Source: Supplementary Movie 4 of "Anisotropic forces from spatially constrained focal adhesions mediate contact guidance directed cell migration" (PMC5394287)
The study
The authors plate human and mouse breast and pancreatic carcinoma cells on collagen-coated surfaces moulded with parallel submicrometre ridges and grooves, a model of aligned collagen fibres, and ask how cells sense and respond to this texture (contact guidance).

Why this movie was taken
It follows the adhesions of one living cell over time. The cell is an MDA-MB-468 human breast carcinoma cell, a line the authors chose for live adhesion imaging because its adhesions are conspicuous and punctate. It expresses GFP-paxillin, which labels focal adhesions (bright spots and streaks on a dimmer cell body). No drug treatment is mentioned. Single greyscale panel; the faint vertical striping is probably the ridge direction. Most experiments used 800 nm ridges and grooves, but the size is not stated for this movie. The printed clock runs from 0 to 119 min over 120 frames, about 1 min apart. Scale bar 20 µm.

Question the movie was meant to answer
How do the focal adhesions and the outline of a cell on a ridged surface change over time, and does adhesion behaviour depend on orientation relative to the ridges?

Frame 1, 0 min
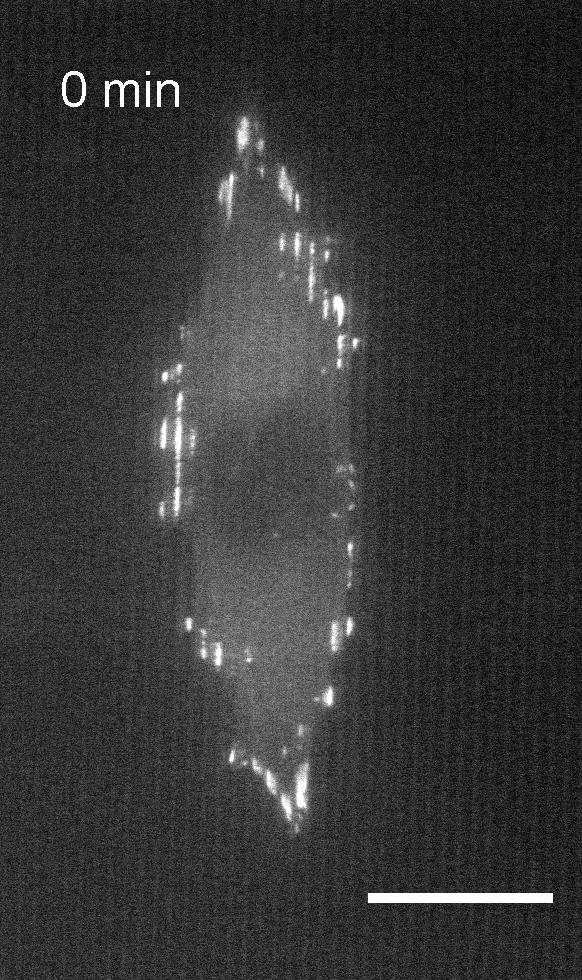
This carcinoma cell is already aligned with its ridges, a spindle roughly 78 µm long and 20 µm wide whose long axis follows the faint striping. It grips the collagen coating through integrins. Inside the membrane, paxillin and other adaptors link clustered integrins to actin, and actomyosin pulls on those links. In other cells, adhesions under tension tend to grow and persist, while those that lose load or fail to mature disassemble. On ridges, an adhesion can lengthen along a ridge top but has little room across it, so the texture may bias which ones survive. The movie tests this by following assembly, loss and cell outline together.

At the start, GFP-paxillin is concentrated in adhesions at the two tapered ends and along both flanks, with almost none under the cell centre, as expected if tension is carried at the periphery. Most adhesions are narrow streaks parallel to the ridges: about four in five of the elongated ones lie within 15° of the ridge axis. The striping repeats every 1.6 µm and neighbouring streaks share that spacing, which fits one adhesion per ridge at the usual 800 nm ridge and groove size. Some at the tips are broader and slanted, following the converging edges, and small dots on the flanks could be either nascent or dissolving. The dimmer central zone is probably the nucleus excluding cytoplasmic paxillin. One frame cannot show turnover or a migration direction.

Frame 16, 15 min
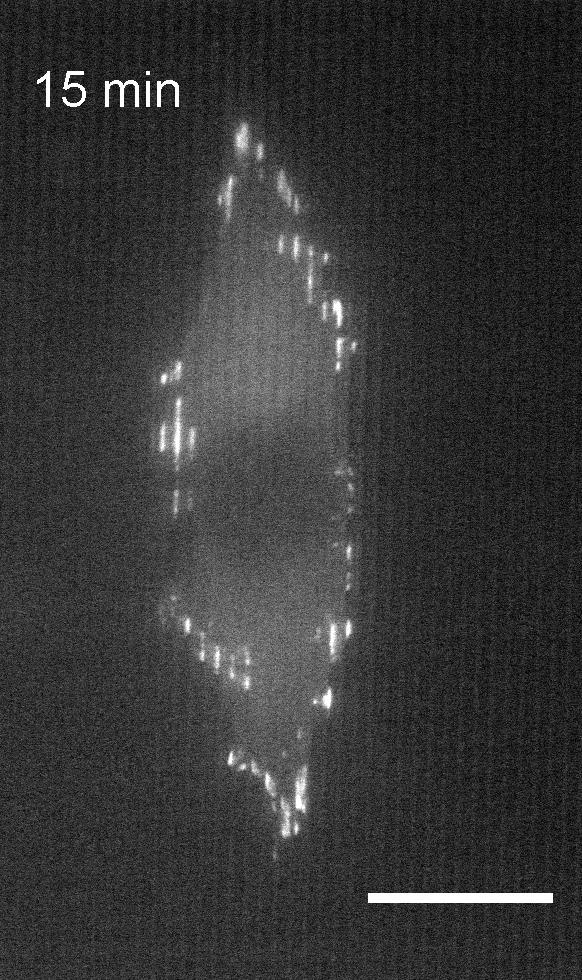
The cell is remodelling its grip locally while most of its anchors hold. The larger adhesions at the upper tip and along the opposite flank stay on the same ridges for 15 min, so its outline barely changes. On the lower left flank, paxillin-rich dots appear within the first few minutes and brighten, extending the slanted row by about two ridges toward the cell's axis. By 12–15 min, faint dots also appear just outside this row, suggesting a small protrusion crossing onto neighbouring ridges. At the lower tip, the leading slanted adhesion extends, straightens onto the ridge axis and roughly doubles its paxillin signal. A faint adhesion then forms about 2.5 µm beyond it, so that end is probably probing along the ridges.

Higher on the left flank, an outer adhesion fades within about 10 min and the long streak beside it breaks up, losing much of its lower part. Ridge alignment therefore does not guarantee survival; local loss of tension or membrane withdrawal could explain this disassembly, but neither force nor actin is visible. The new contacts remain small and may not mature.

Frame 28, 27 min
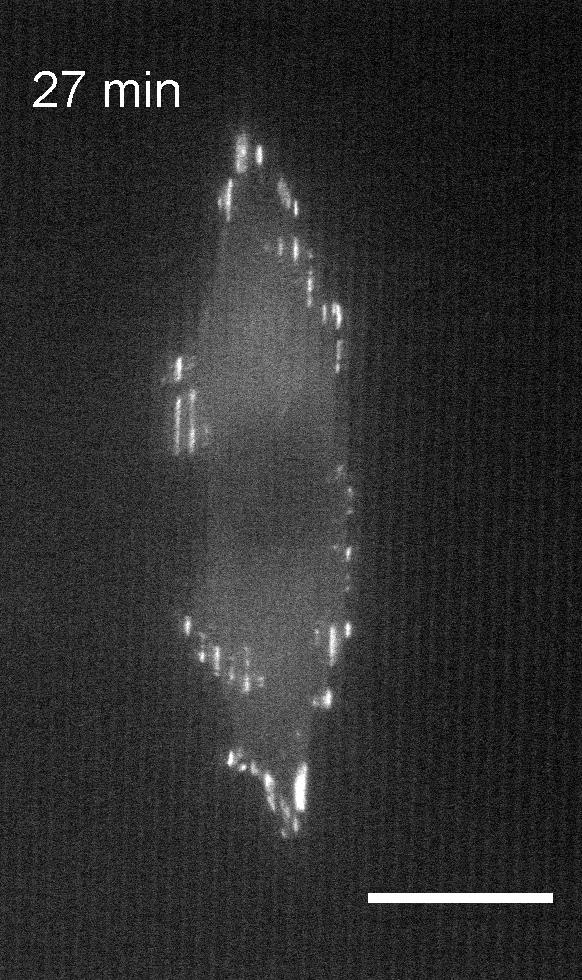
The cell pulls in at many points around its margin within a few minutes. Between about 20 and 25 min several exposed adhesions weaken almost together: the outermost streak of the left mid-flank cluster disappears, the protrusion lower on that flank collapses, the probe beyond the lower tip vanishes while the tip adhesion behind it halves in brightness, and two outer dots on the upper right flank dissolve. At the upper tip, the leading adhesion shifts about 1 µm inward along its ridge. Many inner anchors change little and the thick lower-tip streak brightens, so a loss of focus is unlikely. A brief cell-wide rise in contractility or pause in protrusion could explain the timing, but neither is visible and it could be chance.

On the left mid-flank, loss comes with replacement one ridge inward. The innermost streak of the cluster brightens and extends upward along its own ridge, from about 3 to 7 µm, and a faint contact starts one ridge further in. Each streak keeps its lateral position, so this looks like disassembly and new growth rather than sliding across grooves. Probably load passes to the inner adhesions as the edge withdraws. The broken remnants below are gone by about 22 min, leaving that stretch of edge without visible adhesions. The cell stays aligned.

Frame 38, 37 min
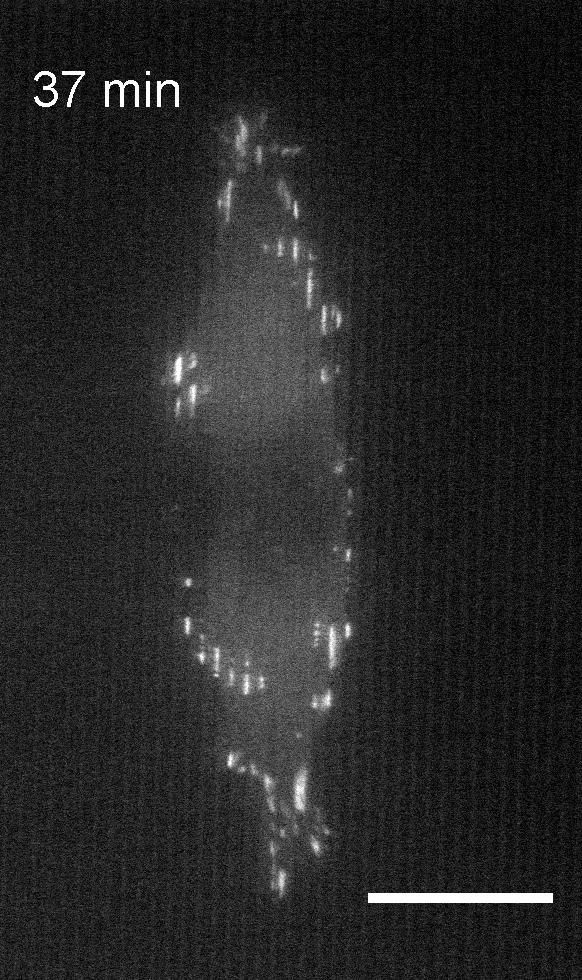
The cell is lengthening along the ridges at both ends while pulling in its flanks. From about 29–30 min the lower tip sends out two prongs and plants paxillin-rich contacts as it goes, the longer prong gaining about 6 µm, most of it within a few minutes; probably actin polymerisation drives this advance. Unlike the earlier probe, these contacts brighten and remain. The thick streak behind them dims, perhaps as it loses load. The upper tip regains its lost ground and adds about 1 µm, so neither end is clearly a settled front. There, paxillin also forms a streak across the ridges from 30 min, so contacts can assemble in that orientation; its durability is untested.

In the left mid-flank cluster, both long streaks disassemble from their lower ends, shrinking from 6–7 to 2–4 µm, while the contact above them strengthens. The inner streak's earlier growth therefore did not secure it. On the bare edge below, two contacts flare up from about 31 min and are gone by 37, a failed attempt to regain that stretch. On the upper right flank, an outer streak fades as a contact appears one ridge inward, repeating the inward replacement seen opposite.

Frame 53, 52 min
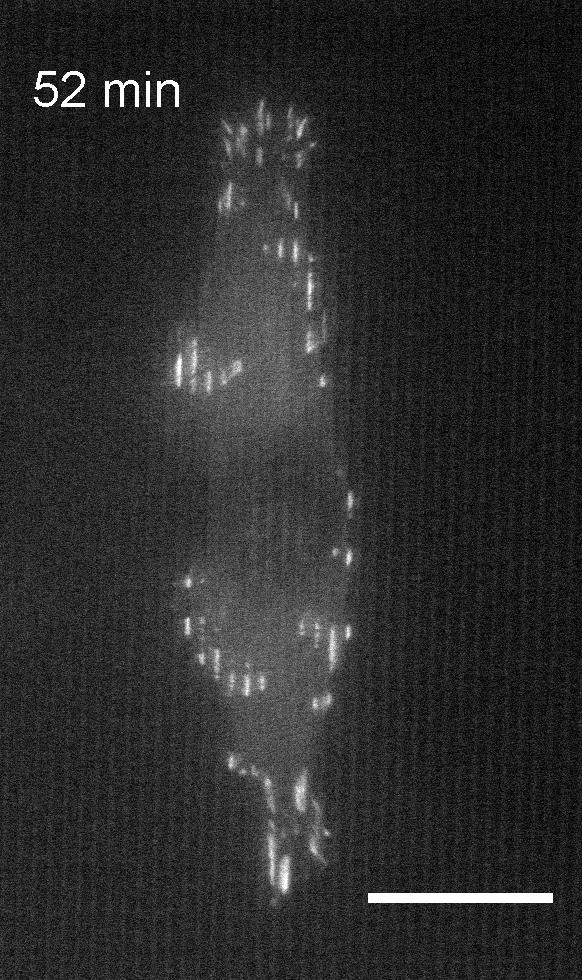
The cell has paused its advance at the lower tip and is consolidating it. The end holds its ground for about 15 min, until a faint contact appears roughly 1 µm ahead at 52 min. In the longer prong the streaks lengthen along their ridges, one to about 5 µm, and the leading contact thickens. This is the expected response to actomyosin load, though tension is not visible.

The upper tip gains about 1.5 µm and assembles a fan of separate contacts. A sideways probe on its left, seen from 40 min, fails by about 50. The cross-ridge streak starts breaking up by about 44 min and is gone by 52; what survives at its outer end is a short ridge-aligned contact. The transverse part lasted about 15 min, whereas many ridge-parallel anchors elsewhere have persisted longer; one case cannot establish an orientation rule.

In the left mid-flank cluster, the lower outer remnants dissolve while contacts form progressively inward: the third ridge by 40 min, the fourth by 44, then an oblique contact by 47. The outermost upper anchor holds, so this is partial replacement. The upper right flank again replaces outer adhesions with one a ridge inward.

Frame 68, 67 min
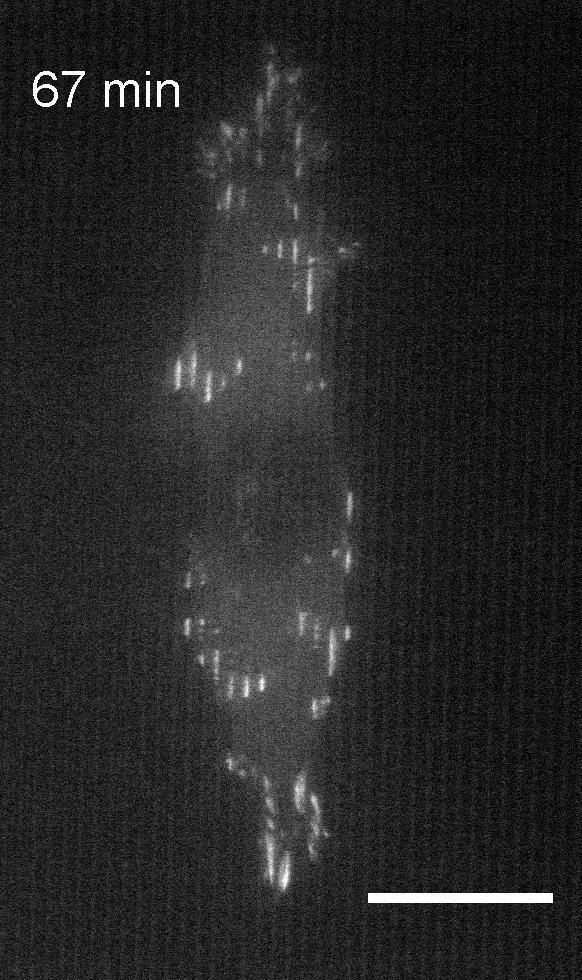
The upper tip has become the more active front, while the lower tip holds without lasting gain. The upper end advances in steps, by about 6 µm along the ridges, assembling mostly ridge-parallel contacts as it goes, probably driven by actin polymerisation. At the lower end, the faint contact ahead of the tip grows into a thin probe about 3 µm long by 58 min, then is withdrawn by about 64; the thick streaks behind remain. This does not yet establish net migration.

The cell also probes sideways: from about 62 min, the upper right flank plants small contacts outward, reaching roughly three ridges beyond the long streak by 67. Ridges therefore do not block protrusion, though these contacts are untested. Just below, a larger cluster breaks up, leaving weak dots, some one ridge further inward.

In the left mid-flank cluster, the third-ridge streak lengthens to about 3 µm, while the oblique contact separates into a fading dot and a short ridge-parallel streak. Slanted contacts at the right of the upper tip likewise give way to straighter ones, consistent with ridges favouring aligned adhesions, although the newest contact at that tip is again steeply slanted.

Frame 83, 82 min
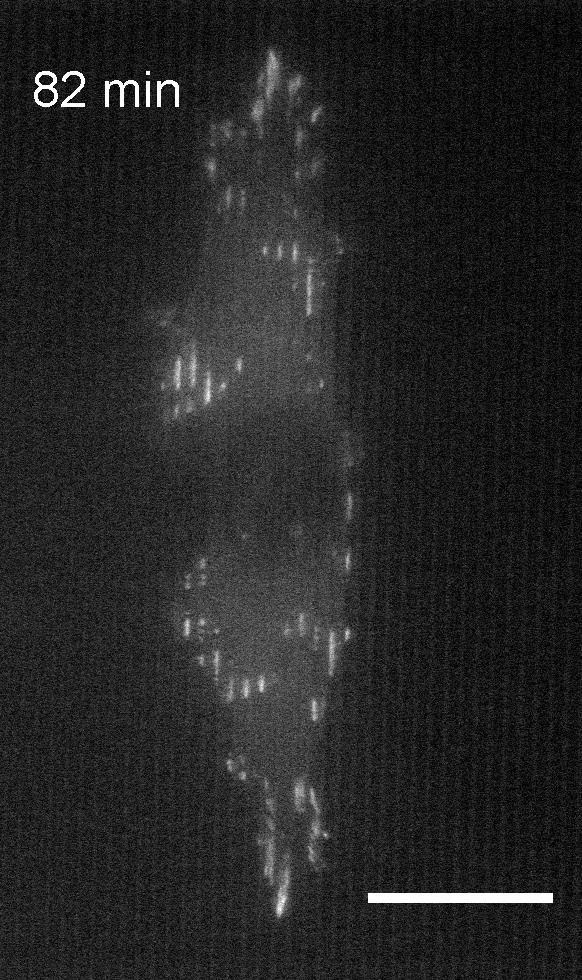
The cell has swapped roles at its ends again: the lower tip extends while the upper tip consolidates. From about 72 min the lower end sends a thin probe along its ridges, and this one holds, carrying a bright, ridge-parallel contact about 3 µm further out by 82 min. The neighbouring streak behind it dims, probably as load shifts forward. The upper tip gains almost nothing, but its leading streak thickens, as expected if new contacts mature once protrusion stalls. On that tip's right edge a contact appears at about 73 min, tilted roughly 50° from the ridges. As it lengthens from under 1 to about 2 µm, its tilt falls to about 30°, so an off-axis contact can straighten as it grows rather than simply dissolve.

Sideways probing has mixed success. The upper right outgrowth keeps dotted contacts until about 80 min, then mostly loses them without forming a long streak, while the long streak inside it persists. On the left mid-flank, spread turns outward while the inner streaks stay: by 80–82 min small contacts appear below the cluster and one ridge outside it, with a faint outgrowth above. Another faint patch appears on the right mid-flank. Crossing ridges thus seems possible, but lateral contacts have so far rarely matured.

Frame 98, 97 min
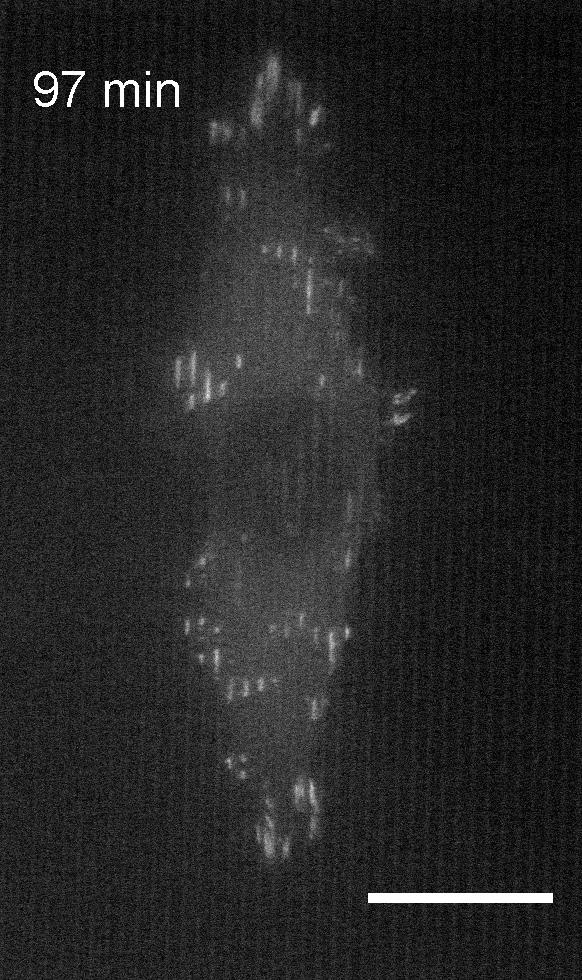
The cell loses its lower front and most of its left-flank outgrowths together, while it spreads sideways on the right. The lower tip's bright leading contact fades between about 85 and 90 min, and most of a 6 µm retraction is over by 92; ridge alignment and strong paxillin did not secure it. The left flank's outgrowths peak at about 87–88 min and are nearly all gone by 92, one of them despite a ridge-parallel streak several micrometres long. One small contact survives under the cluster, whose main streaks remain. The upper tip holds.

On the right mid-flank, a protrusion plants a faint contact several ridges beyond the old edge by 87 min. It brightens by 90, a second joins it, and both persist at 97. These lie steeply across the ridges, the larger about 3 µm long at first and some 75° off axis, so adhesions can strengthen off-axis, at least for 10 min, perhaps under sideways pull. The edge behind follows by about two ridges, and the aligned streak it passes fades by about half. Small contacts also spread outward higher up.

Losses on two sides coincide with gain on the third, so protrusion or tension is probably being redistributed, although one coincidence cannot show that the regions are linked.

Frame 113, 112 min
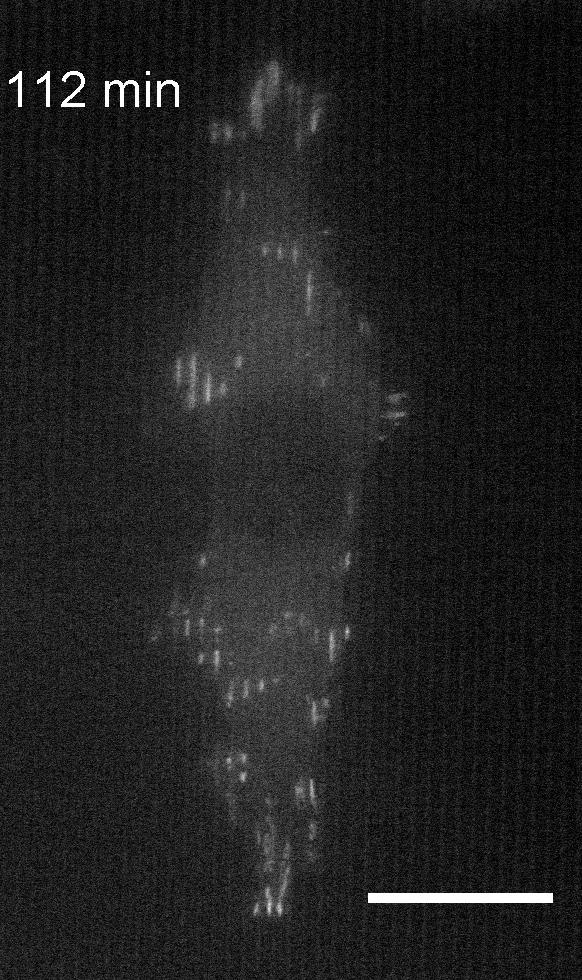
The cell has re-extended its lower end along the ridges while giving up most of its spread on the right. The lower tip advances about 6 µm, mostly from 100 to 104 min, then stalls; by 107 min paxillin concentrates in contacts at the new edge, three of them bright at 112. The broader adhesions behind become diffuse, probably as load passes forward. The upper tip holds until about 107 min, then pulls back roughly 1 µm, so the ends still trade activity rather than show steady migration. The once-slanted contact on that tip's right edge survives, lengthening to about 3 µm as its tilt falls from about 25° to 13°.

On the upper right, the dotted outgrowth collapses by about 107 min. Lower down, the right mid-flank loses its faint paxillin and withdraws by one or two ridges. Yet the off-axis contacts beside it survive as a remodelled site for about 25 min, now lying almost across the ridges. They outlast the earlier cross-ridge streak, so orientation alone does not dictate lifetime; sideways tension may sustain them.

From about 107 min, the lower left flank probes outward by about two ridges with faint, untested contacts.

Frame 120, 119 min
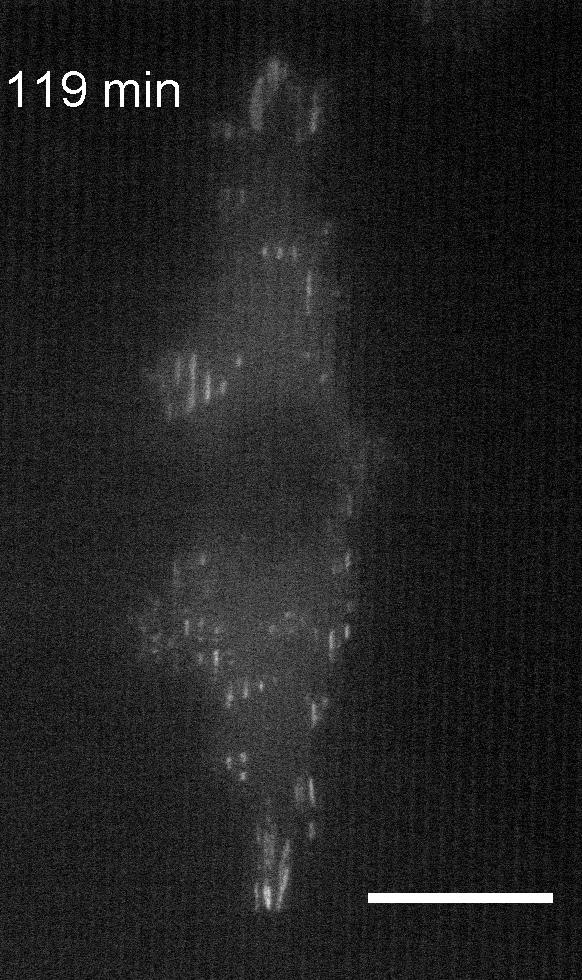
The cell has let go of its off-axis anchor on the right and is probing sideways at new sites. The nearly cross-ridge contacts there, still strong at 113 min, dim by 114 and are gone by 116, ending a site that lasted just under 30 min. The flank above draws in by about two ridges to a straight edge along the ridges. Loss of adhesion may have released the edge, or falling tension may have dissolved the contacts; the movie cannot separate these. From about 116–117 min, a new protrusion starts a few micrometres below, reaching about three ridges outward by 119, with only faint paxillin. Opposite, the mid-flank cluster also spreads about two ridges outward while its long ridge-parallel streaks hold, and the lower left outgrowth widens slightly.

At the stalled lower tip, dot-like contacts lengthen into streaks along the ridges, as expected during maturation under load. The cell ends still aligned: it crosses ridges repeatedly, but its sideways gains have mostly been transient.

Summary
This carcinoma cell grips collagen through integrin adhesions that paxillin helps link to actin. Actin polymerisation probably pushes the edge out, and actomyosin loads the new contacts; neither is visible here. The cell kept its long axis on the ridges throughout, lengthening from about 78 to 92 µm, with a peak near 95 at 74–76 min, while its tips and flanks were remodelled.

Many exposed contacts around the margin were lost together between 20 and 25 min. Until 52 min the left mid-flank replaced outer streaks with new ones on ridges further in. The lower tip advanced from about 29 to 37 min, and the upper tip gained about 6 µm from 52 to 67. The lower tip extended again by 82, lost about 6 µm from 85 to 97 (mostly by 92), then re-extended from 100 to 104 min.

Sideways protrusions formed repeatedly and mostly failed. The strongest, on the right mid-flank, held steep off-axis contacts from 87 to about 115 min. Fresh sideways spreading was under way at 119. About a dozen anchors meanwhile occupied the same sites for nearly two hours.

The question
The movie shows the changes over time clearly but answers the orientation question only partly. Adhesions turn over while the aligned outline persists (0, 27, 67, 97 and 119 min). About 80% of elongated adhesions lie within 15° of the ridges, and the longest-lasting, on the lower right flank and the upper right streak, are aligned (compare 0, 67 and 119). Two strongly off-axis sites lasted about 15 min (30–45) and just under 30 min (97; gone by 119). A third off-axis contact, at the upper tip, did not dissolve: from about 73 min its tilt fell from roughly 50° to 10° as it lengthened to about 3 µm (compare 82, 97 and 119).

This fits ridges steering adhesion growth, but aligned streaks also dissolved (left flank, 27–37) and off-axis contacts strengthened. Orientation and location are confounded, because off-axis contacts sit at active protrusions. In fibrosarcoma cells on aligned fibres, adhesions in aligned protrusions had a median life of 16.7 min against 3.8 in oblique ones, with the same confounding by retraction [PMC5662575]. Another study, on larger adhesive lines, explains cell alignment by avoidance of gaps without constrained adhesions [PMC7357833]. A companion movie of this line at a flat border shows adhesions on the flat side fanning out, many across the ridge direction, but one cell each supports no rule.

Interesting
Exposed contacts failed nearly together at 20–25 min, and again on the left flank and lower tip at 85–92 min while the right side strengthened. The timing is measured; a shared cause, such as a contractility pulse, is a guess. Image a RhoA or myosin reporter alongside paxillin and ask whether a pulse precedes each loss.

The slanted contact at the upper tip straightened while it grew. Perhaps only the part on a ridge top can lengthen, or the local pull turned along the ridge. The straightening is clear, the mechanism is not. Image actin with paxillin and compare the same tip on flat collagen.

The right flank withdrew as its off-axis contacts dissolved, so sideways pull may have sustained them. The association is a single event, and cause and effect are unresolved. Measure traction, or ablate the actin attached to the contacts and see whether paxillin leaves before the edge moves. GFP dims overall, probably partly from bleaching, so compare lifetimes rather than brightness.

